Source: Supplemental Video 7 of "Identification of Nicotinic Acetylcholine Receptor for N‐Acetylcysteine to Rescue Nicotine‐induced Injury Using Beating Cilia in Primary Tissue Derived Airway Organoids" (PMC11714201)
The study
The authors grow airway organoids from human bronchial tissue, with cilia on the outer surface, and use ciliary beating as a readout of exposure to cigarette smoke or nicotine and of treatment with N-acetylcysteine (NAC).

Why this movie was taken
It tests liquid NAC, added to the medium before organoids at an air-liquid interface are exposed to the gaseous phase of cigarette smoke. A cigarette was burned once an hour for 3 h. The layout is a 3 × 4 grid: rows are NAC at 1 mM (top), 0.5 mM (middle) and 0 mM (bottom); columns are 0, 1, 2 and 3 h. Panels are label-free, greyscale bright-field recordings played side by side, so the hours are between columns, not along the movie. The methods give 1 ms intervals for 10 s per organoid (and 50 ms exposure); playback speed is not stated. The analysis aligns images to the first one, which may explain tilted panels and black edges, though this is not stated for the movie. Scale bars 50 µm (right column); magnification differs between rows.

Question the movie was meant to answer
How does ciliary beating compare across NAC concentrations and hours of smoke exposure?

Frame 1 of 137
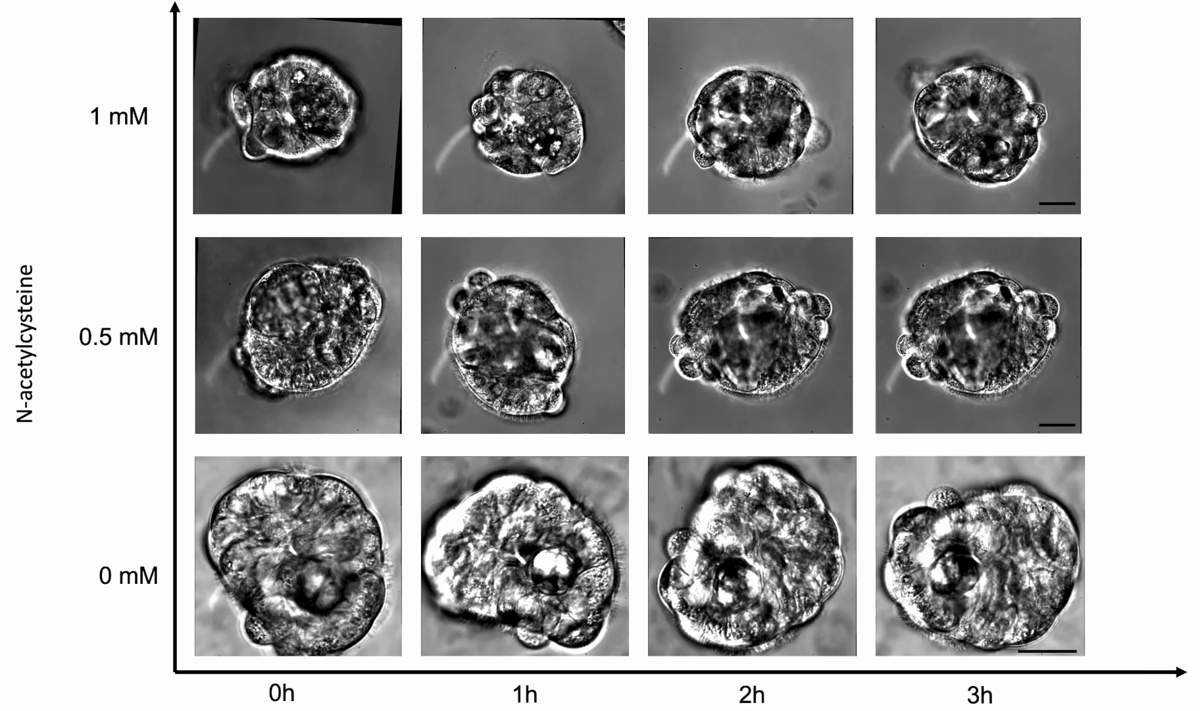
Each organoid is a ball of human bronchial epithelium turned apical-side out, so its multiciliated cells face the medium and their cilia form a short fringe around the rim. The fringe is clear on the 0.5 mM organoid at 1 h and along one flank of the untreated organoid at 1 h. In airway epithelium generally, dynein motors burning ATP slide the axonemal microtubules to bend each cilium, and neighbouring cilia coordinate their strokes to move mucus. Cigarette smoke delivers oxidants and reactive aldehydes that can impair this machinery. NAC supplies cysteine for glutathione and may also react directly with some of these toxicants, so the experiment asks whether it preserves beating.

At this moment the epithelia are intact, with continuous outlines and ciliated stretches still present after smoke. Rounded cells or blebs bulge from many surfaces; these may be shedding or stressed cells, but some appear at 0 h, so smoke alone cannot explain them. The untreated organoids each hold a rounded inclusion, possibly a lumen or trapped debris, also present before exposure. A still frame shows that cilia exist, not whether they beat. The 0.5 mM panels at 2 and 3 h look identical, so they may not be independent evidence.

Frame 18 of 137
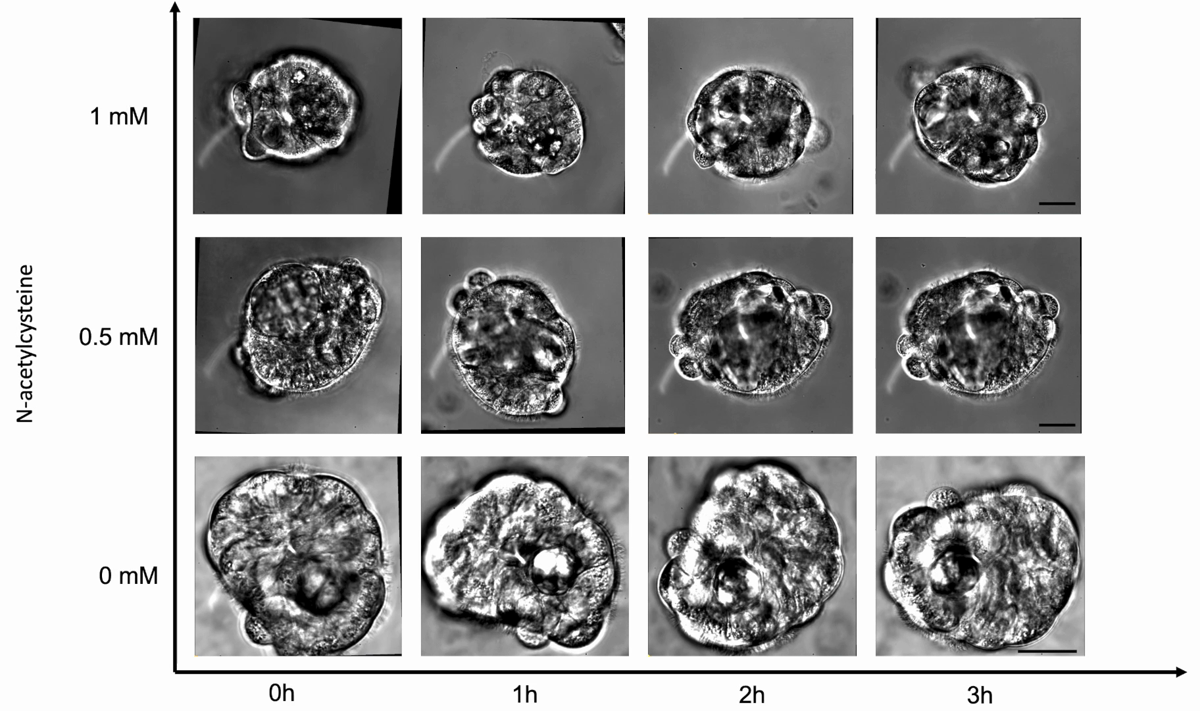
Multiciliated cells are beating on most of these organoids while the epithelium beneath them holds still, but the untreated organoid at 3 h has stopped. On the untreated organoid at 1 h, tufts along the flank spread and bunch over fixed cell borders, and both 0.5 mM organoids at 0 and 1 h change along much of their rims. At 2 h without NAC only a short arc of rim and one surface patch still move. At 3 h without NAC short tufts still stand on the rim and none visibly bends, so the cilia are present but idle. All the 1 mM organoids keep at least some moving patches, as does the 0.5 mM one shown at 2 and 3 h. Dynein-driven bending would produce this motion, and toxicants or energy loss stopping dynein would end it without removing the cilia. In other human bronchial cultures smoke lowers beat frequency within 3 h [PMC4628339].

Black borders widen slowly around the 0 h organoids and around the 0.5 mM organoid at 1 h, while the tissue stays centred. If alignment causes this, these organoids were turning or drifting. Cilia on an outward-facing surface can propel an organoid, though medium flow or stage drift could too.

No blebs detach and no epithelium breaks, so beating fails without visible acute injury. The 0.5 mM panels labelled 2 and 3 h still match, which weakens that row.

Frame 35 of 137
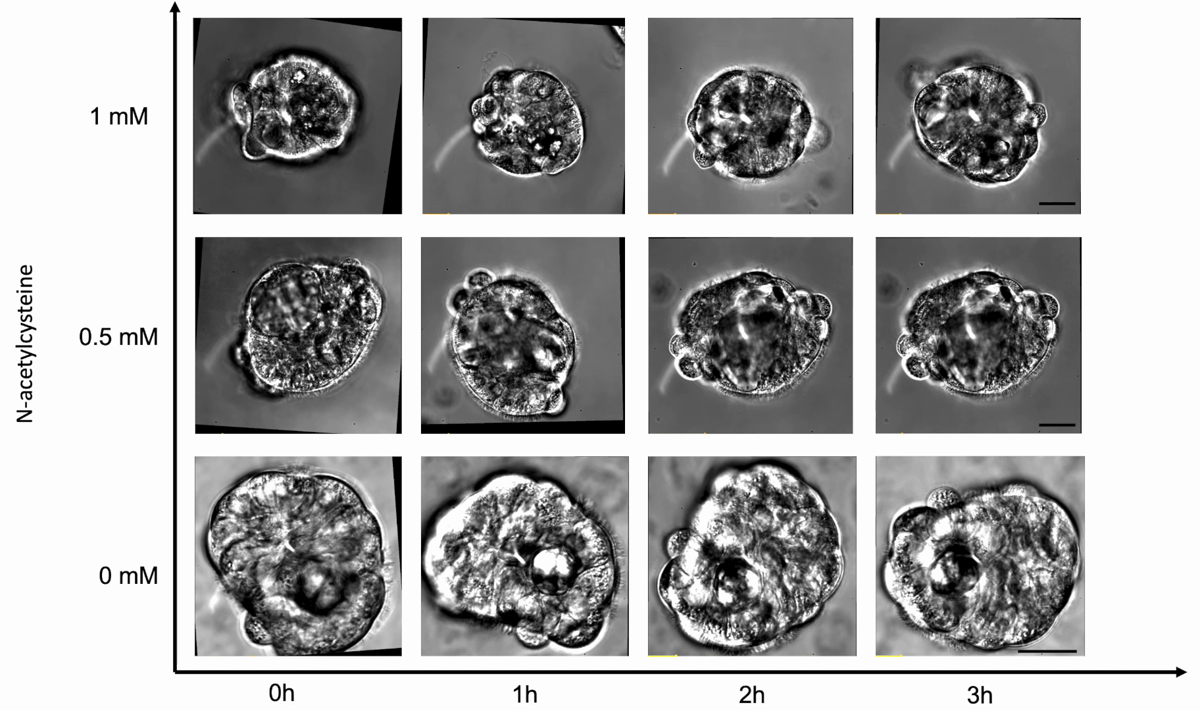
The pre-smoke organoids turn slowly while their epithelium keeps its shape. If alignment makes the margins, the 1 mM organoid at 0 h has turned most, and the 0.5 mM and untreated ones at 0 h are tilted by about 4 degrees; the 1 mM organoid at 1 h is also turning. The 0.5 mM organoid at 1 h tilts by only about one degree and mainly slides. Cell borders, blebs and inclusions hold their positions, so each tissue moves as one body. Unbalanced thrust from cilia could turn a loose organoid; medium flow remains possible.

On the untreated organoid at 1 h, the flank fringe keeps changing shape, though the organoid shows no comparable turning. Its cilia may push in balancing directions, or it may be held in place, so turning is a poor measure of beating.

The rim is the better measure, and there the untreated organoids still decline with smoke: broad motion at 1 h, a short arc and a patch at 2 h, none at 3 h. The organoid shown for 0.5 mM at 2 and 3 h neither turns nor slides, yet its fringe flickers along about a quarter of the rim. Its cilia are working while the untreated ones at 3 h are not, which fits protection by NAC.

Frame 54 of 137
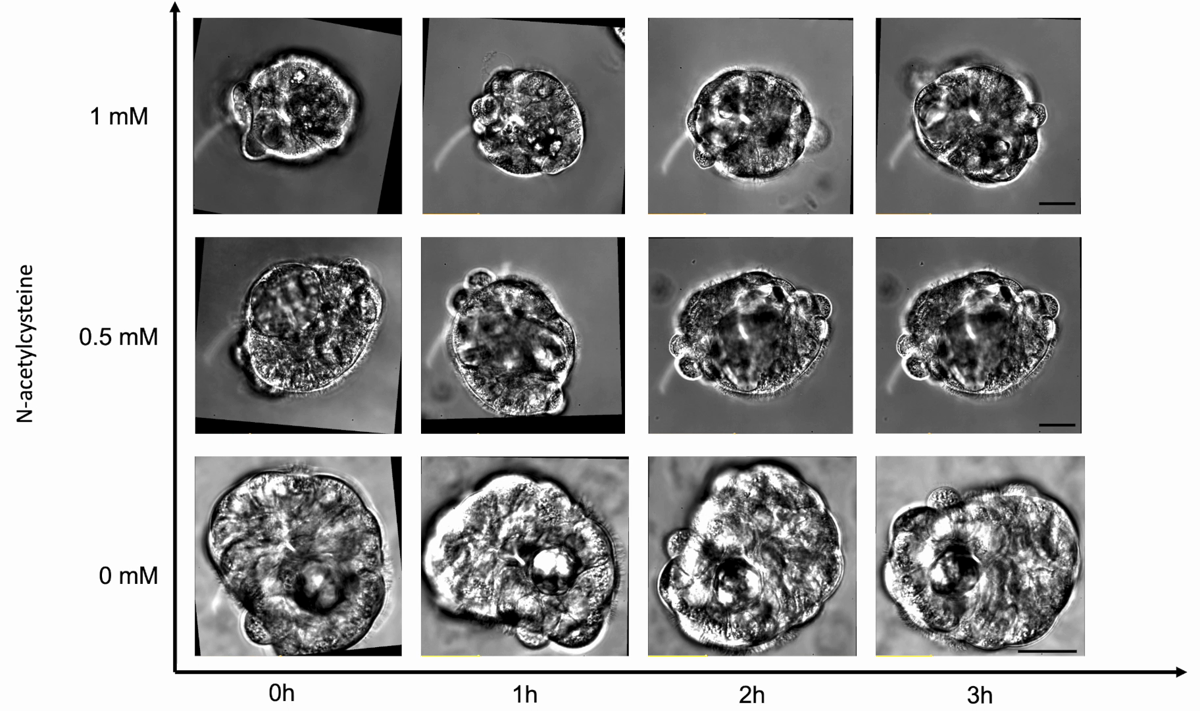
The pre-smoke organoids still turn slowly as rigid bodies. If alignment makes the tilt, over this interval the 1 mM one gains about 2.4 degrees and the 0.5 mM and untreated ones a little over one degree each, so turning before smoke needs no NAC. The untreated organoid slants the opposite way from the other two, and so does the 0.5 mM organoid at 1 h, as might happen if each organoid's uneven patches of multiciliated cells set its own net thrust. Flow could differ between separate recordings too.

Short ciliary tufts along the flank of the untreated 0 h organoid vary in outline while cell borders stay aligned, which fits beating continuing during the turn.

After smoke, the 1 mM organoid at 3 h has begun to tilt by about one degree and patches around its rim keep moving. The untreated one at 3 h shows neither rim motion nor tilt, although its tufts are still attached. Smoke without NAC therefore seems to stop the motors before it removes the cilia. The epithelia remain intact and no blebs are released.

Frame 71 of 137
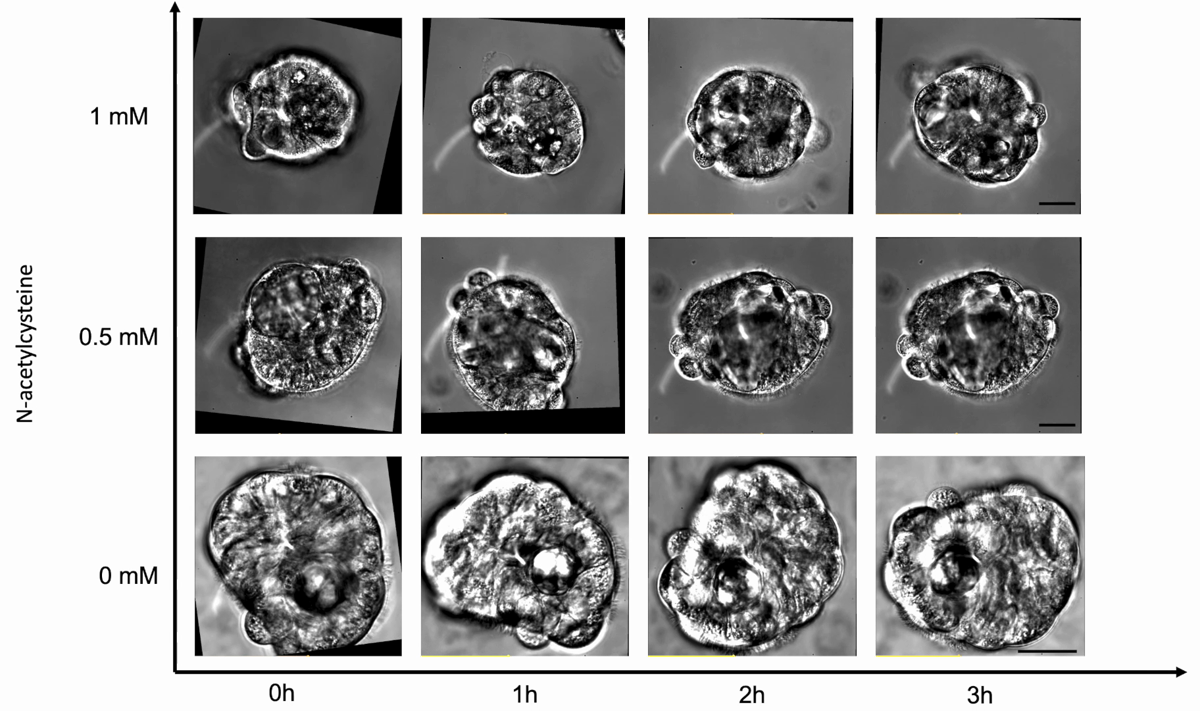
The 0.5 mM organoid at 1 h is mainly sliding through its recording, by about 10 µm over this interval, while the pre-smoke organoids keep turning slowly. If alignment makes the margins, the broadening, nearly parallel black strip below it means translation. Stage drift is a real alternative for this organoid. Uneven ciliary thrust could also do it, since patches of multiciliated cells that do not cancel would give a net push as well as a torque. Its lower pole and the tip of its bleb now lie beyond the field edge, so no tissue has been lost.

The fringe on the untreated organoid at 1 h still splays and bunches over steady cell borders, which fits active beating continuing without NAC after one hour of smoke. At 2 h without NAC only a short arc and a patch still move, and at 3 h none do. The 1 mM organoid at 3 h turns by about one more degree with its rim patches still active. The organoid shown for 0.5 mM at 2 and 3 h stays put, yet its fringe moves. Whole-organoid motion thus cannot rank the doses, but motion at the rim separates NAC from no NAC at 3 h.

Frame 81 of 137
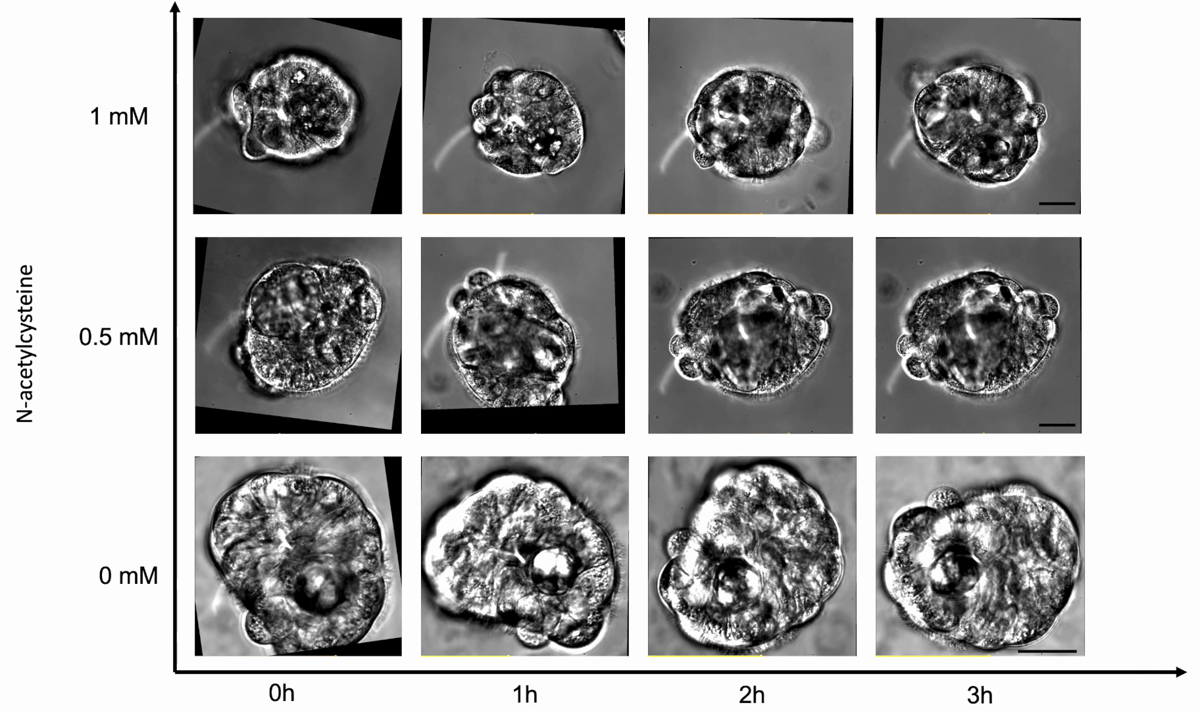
The epithelia stay in much the same state: ciliary fringes change outline from moment to moment while the cells beneath stay fixed, except on the untreated organoid at 3 h, whose tufts remain motionless. The 0.5 mM organoid at 1 h continues its slow slide, with the margin below it creeping slightly wider, and the untreated 0 h organoid gains less than a degree of tilt. At this size viscosity overwhelms inertia, so an organoid cannot coast. If these margins track real motion, something is still driving it, whether sustained ciliary thrust, medium flow or the stage.

Airway cilia generally beat around ten times a second, far faster than this drift, so many small strokes could add up to it. The stated 50 ms exposure would blur much of a stroke, so a soft fringe need not mean weak beating. The untreated 3 h fringe is different, because it does not change from image to image at all. Blebs and inclusions are unchanged, and the two untreated organoids at 2 and 3 h hold position, as does the 0.5 mM one shown for those hours.

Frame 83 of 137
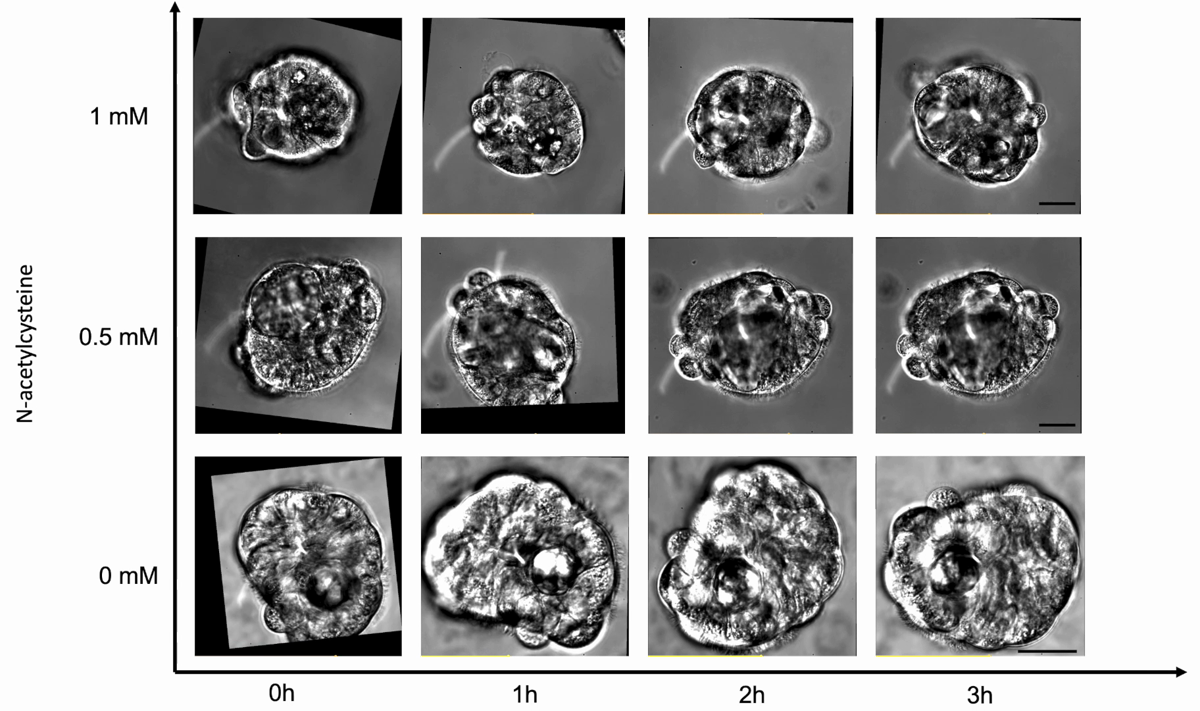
The untreated organoid at 0 h has not contracted, although it suddenly looks about one-sixth smaller. Its epithelium, inclusion, attached bleb and surrounding field all shrink together, which points to a scale change in the image alignment. Real volume loss, through water leaving cells or a lumen collapsing, would shrink the tissue within an unchanged field and would probably distort its cell borders and inclusion. Neither happens.

Cilia remain along this organoid's upper edge and flank, where the soft fringe now resolves into separate tufts. That fits continued beating, though the rescaling makes the comparison less secure.

The jump shows that alignment can misfit a single image of this organoid, so one image cannot be used to judge its turning. The other organoids show no such jump and hold their form, including those exposed to smoke. An interval this short adds nothing to the comparison of ciliary motion between NAC doses.

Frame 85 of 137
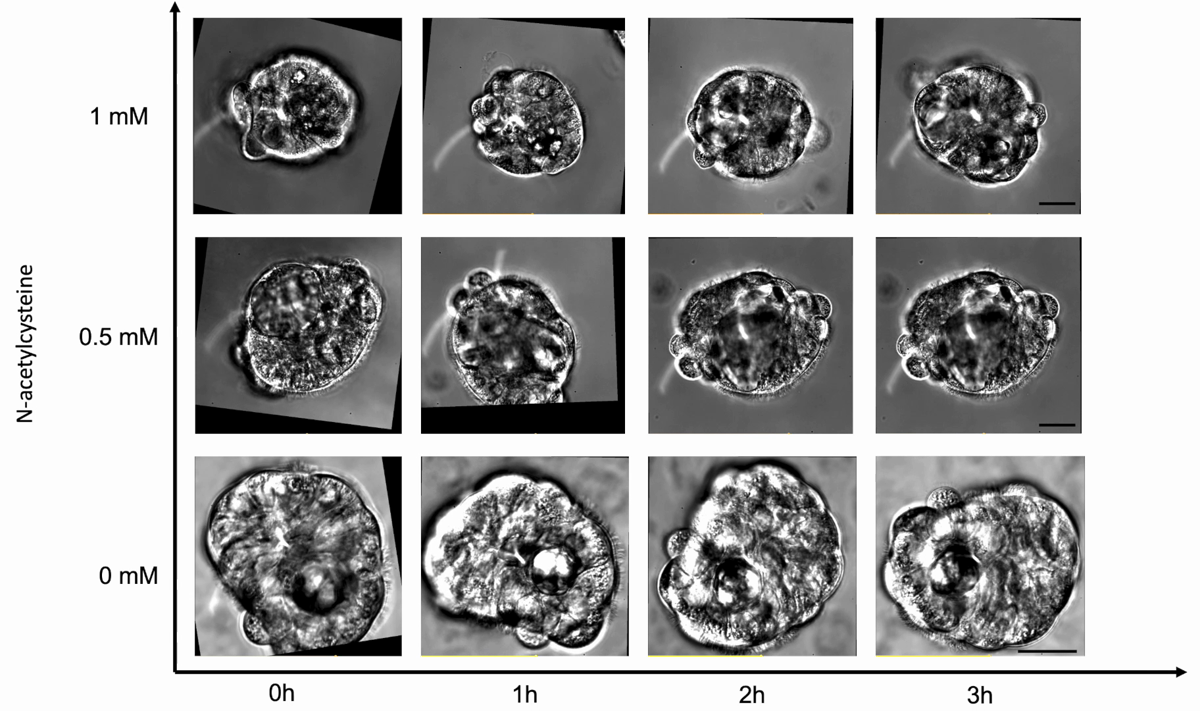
The untreated organoid before smoke probably never changed size. It is back near its earlier dimensions within two frames, with its inclusion, attached bleb and cell folds all enlarging in proportion. Epithelium that had really lost water would have to take it back up through its membranes, and even a fast swelling would not enlarge the surrounding field as well. The recovery strengthens the case for a brief alignment misfit. From just before the jump to just after it, the tilt has grown by less than one degree, in line with the slow turning already under way, so the misfit leaves that reading intact.

Multiciliated cells keep their tufts at its upper pole and along the flank, so no cilia were lost. Tuft outlines differ between the two frames, but rescaling accounts for some of that, so this is weak evidence for beating. The 0.5 mM organoids at 0 and 1 h keep their fringes while cell positions barely change. The smoke-exposed organoids look unchanged, and two frames are too few to add to the NAC comparison.

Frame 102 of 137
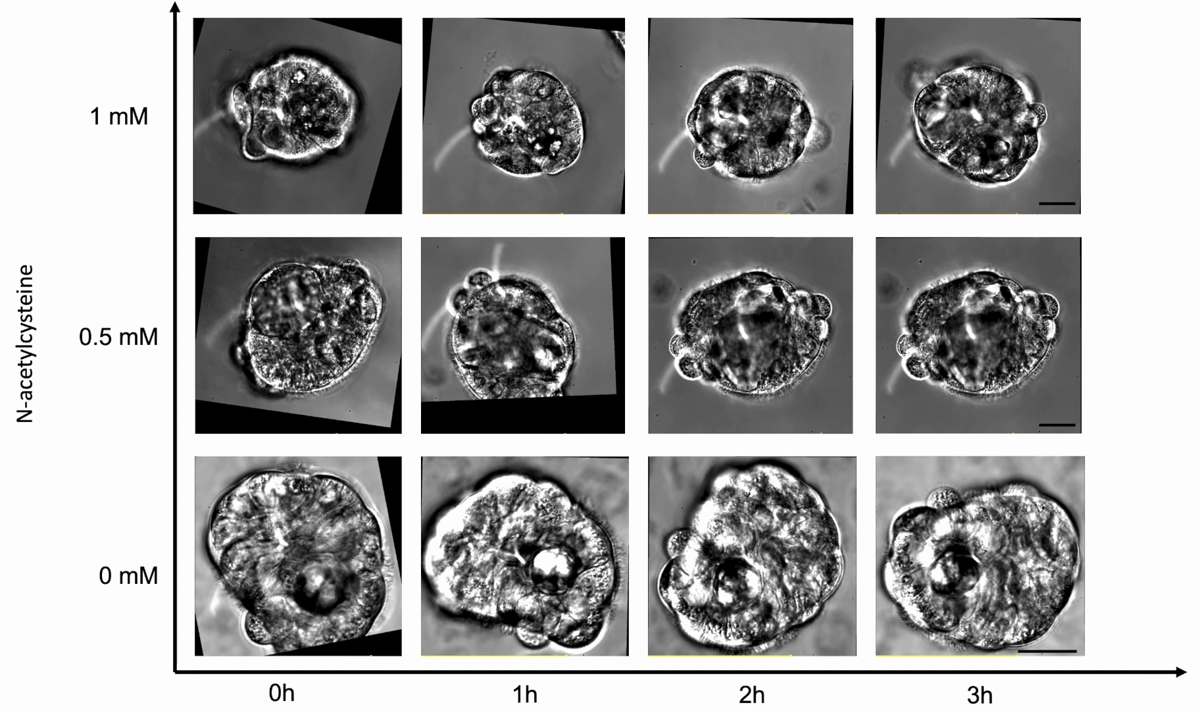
The pre-smoke organoids keep turning past the optics, and the 0.5 mM organoid at 1 h slides about 8 µm further without deforming, while cells hold their places in each epithelium. The 1 mM and untreated organoids at 1 h scarcely move. A pale streak recurs at similar positions across many recordings, so it is probably a mark in the light path and not tissue. In the untreated organoid before smoke, its central copy creeps across fixed cell folds as the lower margin widens. This gives better evidence of relative motion than margins alone. Net ciliary thrust could produce this motion, but the mark cannot separate it from medium flow or stage drift.

Cilia along the untreated 0 h flank still regroup into differently shaped tufts, which fits ongoing beating. After smoke, the 1 mM organoid at 2 h turns by about one degree and those at 2 and 3 h both keep moving ciliary patches. The untreated organoids at 2 and 3 h stay fixed, with a little rim motion left at 2 h and none at 3 h. Beating is thus better kept where NAC was present.

